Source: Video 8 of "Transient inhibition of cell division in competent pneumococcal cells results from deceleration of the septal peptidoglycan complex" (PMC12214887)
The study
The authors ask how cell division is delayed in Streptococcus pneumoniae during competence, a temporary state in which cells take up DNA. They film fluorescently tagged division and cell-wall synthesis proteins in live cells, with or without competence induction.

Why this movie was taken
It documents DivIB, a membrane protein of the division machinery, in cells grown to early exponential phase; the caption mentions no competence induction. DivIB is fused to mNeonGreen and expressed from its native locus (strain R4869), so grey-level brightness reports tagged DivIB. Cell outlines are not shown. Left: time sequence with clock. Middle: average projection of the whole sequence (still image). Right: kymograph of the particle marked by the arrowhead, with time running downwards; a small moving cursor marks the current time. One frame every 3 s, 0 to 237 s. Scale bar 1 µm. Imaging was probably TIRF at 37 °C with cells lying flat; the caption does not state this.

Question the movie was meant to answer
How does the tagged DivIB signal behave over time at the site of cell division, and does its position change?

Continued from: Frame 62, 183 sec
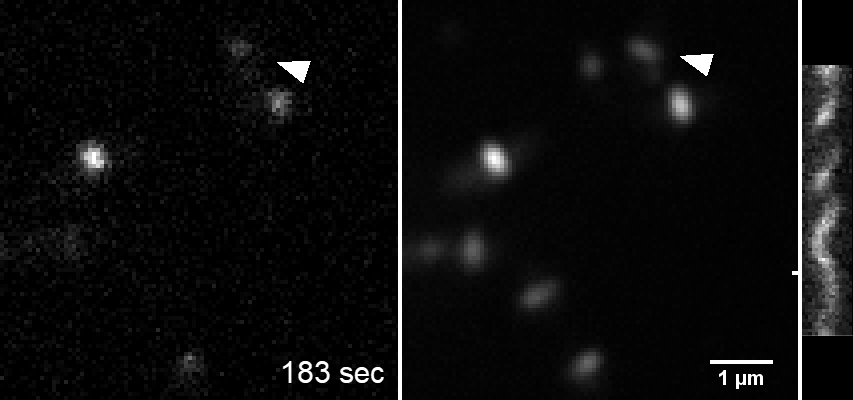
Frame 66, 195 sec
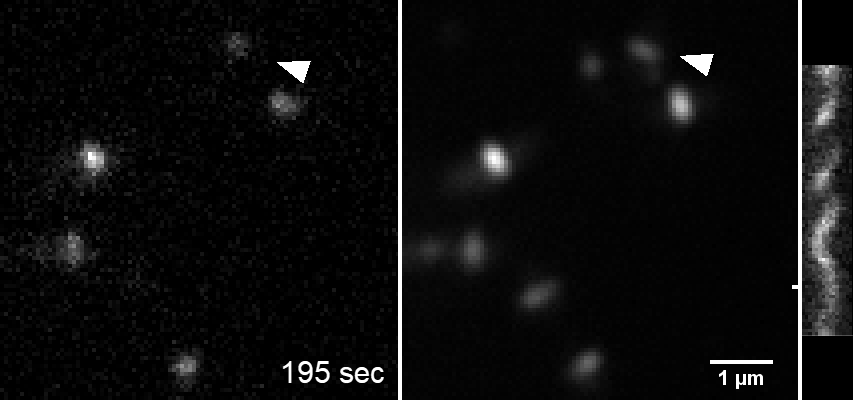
DivIB is back at the dim site within one 3 s step, probably by capture from the membrane pool or recovery from blinking, since rotation at synthase speed would cover only about 0.05 µm. Its near-loss at 183 s was therefore a brief gap. DivIB persists there from 186 s and lies along the septal axis by 195 s. Weak signal flanks it, consistent with mobile DivIB, though the average has a neighbouring patch on that side.

At the marked site, the reverse run slows but does not stop: the focus moves about 0.07 µm in 12 s, near 6 nm/s, as the cursor enters a nearly vertical stretch of the kymograph. DivIB has now retraced about 0.3 µm since 162 s, back to where each pass began. The complex does not disappear near this end, so the dimming at 183 s was not the start of departure. Slow travel around the ring's edge could look similar.

DivIB at the lowest site brightens after 186 s with at most a 0.1 µm shift along its axis, so recruitment is likelier than travel alone. DivIB at the brightest site becomes briefly diffuse at 192 s, but stays put.

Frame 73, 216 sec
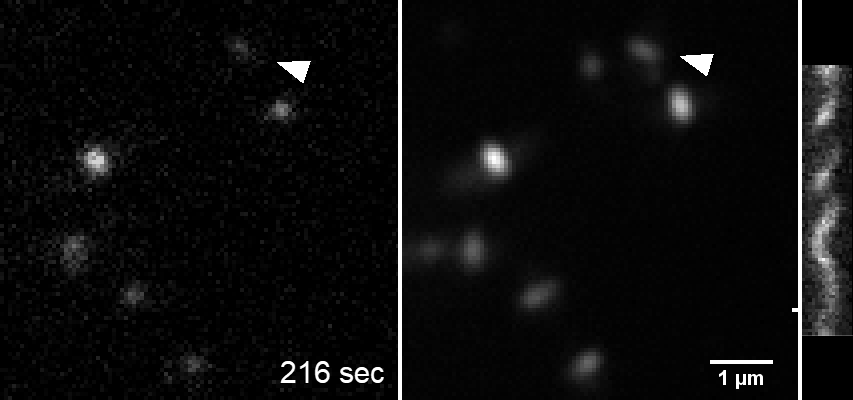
DivIB is probably being recaptured at the formerly two-lobed site. After about 50 s with little more than background there, apart from brief diffuse patches, a broken streak at 204 s gives way to a focus by 210 s, compact by 216 s. It appears near the middle of the average patch rather than at one end, so capture from the membrane pool fits better than slow travel into view, though blinking remains possible.

At the brightest site, the focus moves by no more than about 0.06 µm while a faint DivIB patch lies about 0.55 µm away at 198 s, nearer at 201 s and farther at 204 s. Such erratic positions fit membrane diffusion, without clear septal gain.

At the marked site, DivIB fades after 201 s and is only weakly visible at 216 s, when it has shifted just under 0.1 µm toward the neighbouring site, mostly after 213 s. That is the direction of the earlier passes, so another run may be starting, but the focus is too dim to be sure. At the lowest site, DivIB shifts 0.12–0.15 µm along its axis by 207 s, near 13 nm/s, then dims and falls back. At the bright neighbour of the marked site, it creeps about 0.1 µm at 4–5 nm/s, perhaps a slower population.

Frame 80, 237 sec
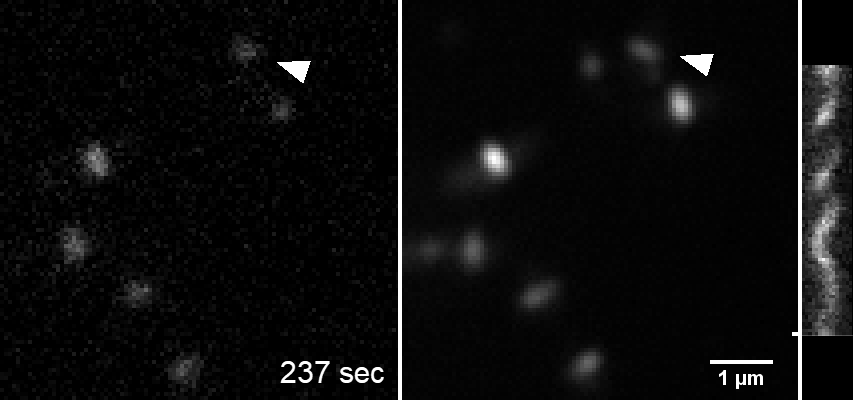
DivIB at the marked site probably makes a weaker fourth run. Its dim focus shifts another 0.1 µm or more toward the neighbouring site by 222 to 228 s, giving about 0.2 µm since 210 s at 10–15 nm/s, the direction and speed of the first three passes. It then slips back about 0.05 µm and holds while regaining some brightness. The faint signal makes this run less certain than the others.

DivIB is still exchanging between the septum and the surrounding membrane as the movie ends. At the brightest site, faint DivIB flanks the septum at 219 and 228 s. A shoulder forms on one side by 231 s, becomes a separate focus about 0.45 µm away at 234 s and is gone by 237 s. This is too quick, and too far off the septal axis, for synthase-driven travel, so brief release or a passing membrane cluster is likelier. The septal focus creeps by less than 0.05 µm and dims; some bleaching is possible.

At the bright neighbour, DivIB nearly vanishes at 222 s and partly returns in place. At the formerly two-lobed site it persists faintly, supporting the recapture suggested at 216 s. The site emptied at 162–168 s stays empty. Over the whole movie, DivIB mostly keeps to the division sites while its position within them changes: slow runs of 10–15 nm/s at several sites, probably with FtsW–PBP2x, alternate with reversals, pauses and faster exchange.

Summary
DivIB is a single-pass membrane protein that, in bacteria generally, acts with DivIC and FtsL to support the septal synthases. Here mNeonGreen-DivIB stays concentrated at a few sites, probably division septa, while its amount and position within them change. At the marked site, DivIB fades by 15 s, then makes three slow passes in the same direction along the septal axis: about 30–57 s, 75–108 s and 123–153 s, each roughly 0.3 µm at 10–13 nm/s. The first two end as signal fades; in the third, the focus reverses after about 162 s and retraces 0.3 µm by 198 s, slowing toward the end. A dimmer fourth run follows at about 210–228 s. Other sites show the same behaviour: the brightest site's focus runs 0.27 µm at 11 nm/s from 0 to 27 s, and the formerly two-lobed site runs 0.4 µm out by 105 s, halts, and returns from 117 to 144 s. DivIB also disappears and returns within one or two frames, too fast for such travel, as at the brightest site at 99–105 s. A plausible reading is that slow complexes follow the synthases FtsW–PBP2x while other DivIB exchanges with a membrane pool. Synthases and cell outlines are not imaged.

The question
The movie answers the question for position: DivIB persists at most apparent division sites, but within them it runs slowly along the septal axis, pauses and can travel either way. The clearest evidence is at the marked site at 36–57 s, 78–105 s, 126–153 s and, in reverse, 162–183 s; at the brightest site at 0–27 s; and at the formerly two-lobed site at 78–105 s and, in reverse, 117–144 s. Not all DivIB moves: the brightest site holds within about 0.02 µm from 141 to 207 s, and the site opposite the marked site's bright neighbour stays still from 45 s until its signal is lost at 162–168 s. These still sites also exclude whole-field drift. The speed is within the spread reported for PBP2x (21.9 ± 12.8 nm/s) and below that of FtsZ, about 31 nm/s (PMC6386697); the PBP2x kymograph in the companion movie gives 8–17 nm/s. The movie does not show what drives the motion, whether the same molecules return, or what competence changes.

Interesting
First, the three passes start about 45–50 s apart. At 11–12 nm/s, one complex would cover only about 0.5–0.6 µm in that interval, a ring under 0.2 µm wide, yet each run alone spans about 0.3 µm. Successive complexes are therefore likelier than one circling (moderate confidence). Sparse single-molecule labelling with septa imaged end-on would test this.

Second, the focus reverses without a gap at two sites, the marked one and the formerly two-lobed one. DivIB may follow a synthase that changes direction, although a second complex or travel around the ring's edge could look similar (low to moderate confidence). In Staphylococcus aureus, DivIB moves at the speed of FtsW, and blocking wall synthesis slows or stops both (PMC10994846). Two-colour tracking with FtsW or PBP2x, plus inhibition of septal synthesis, would test coupling here.

Third, brief DivIB patches appear 0.4–0.7 µm from the brightest septum, as at 42–51 s and 234 s. They could be mobile clusters feeding or leaving the septum, or DivIB in a neighbouring cell (low confidence). Membrane staining, faster imaging and FRAP would distinguish exchange from blinking or neighbouring cells.

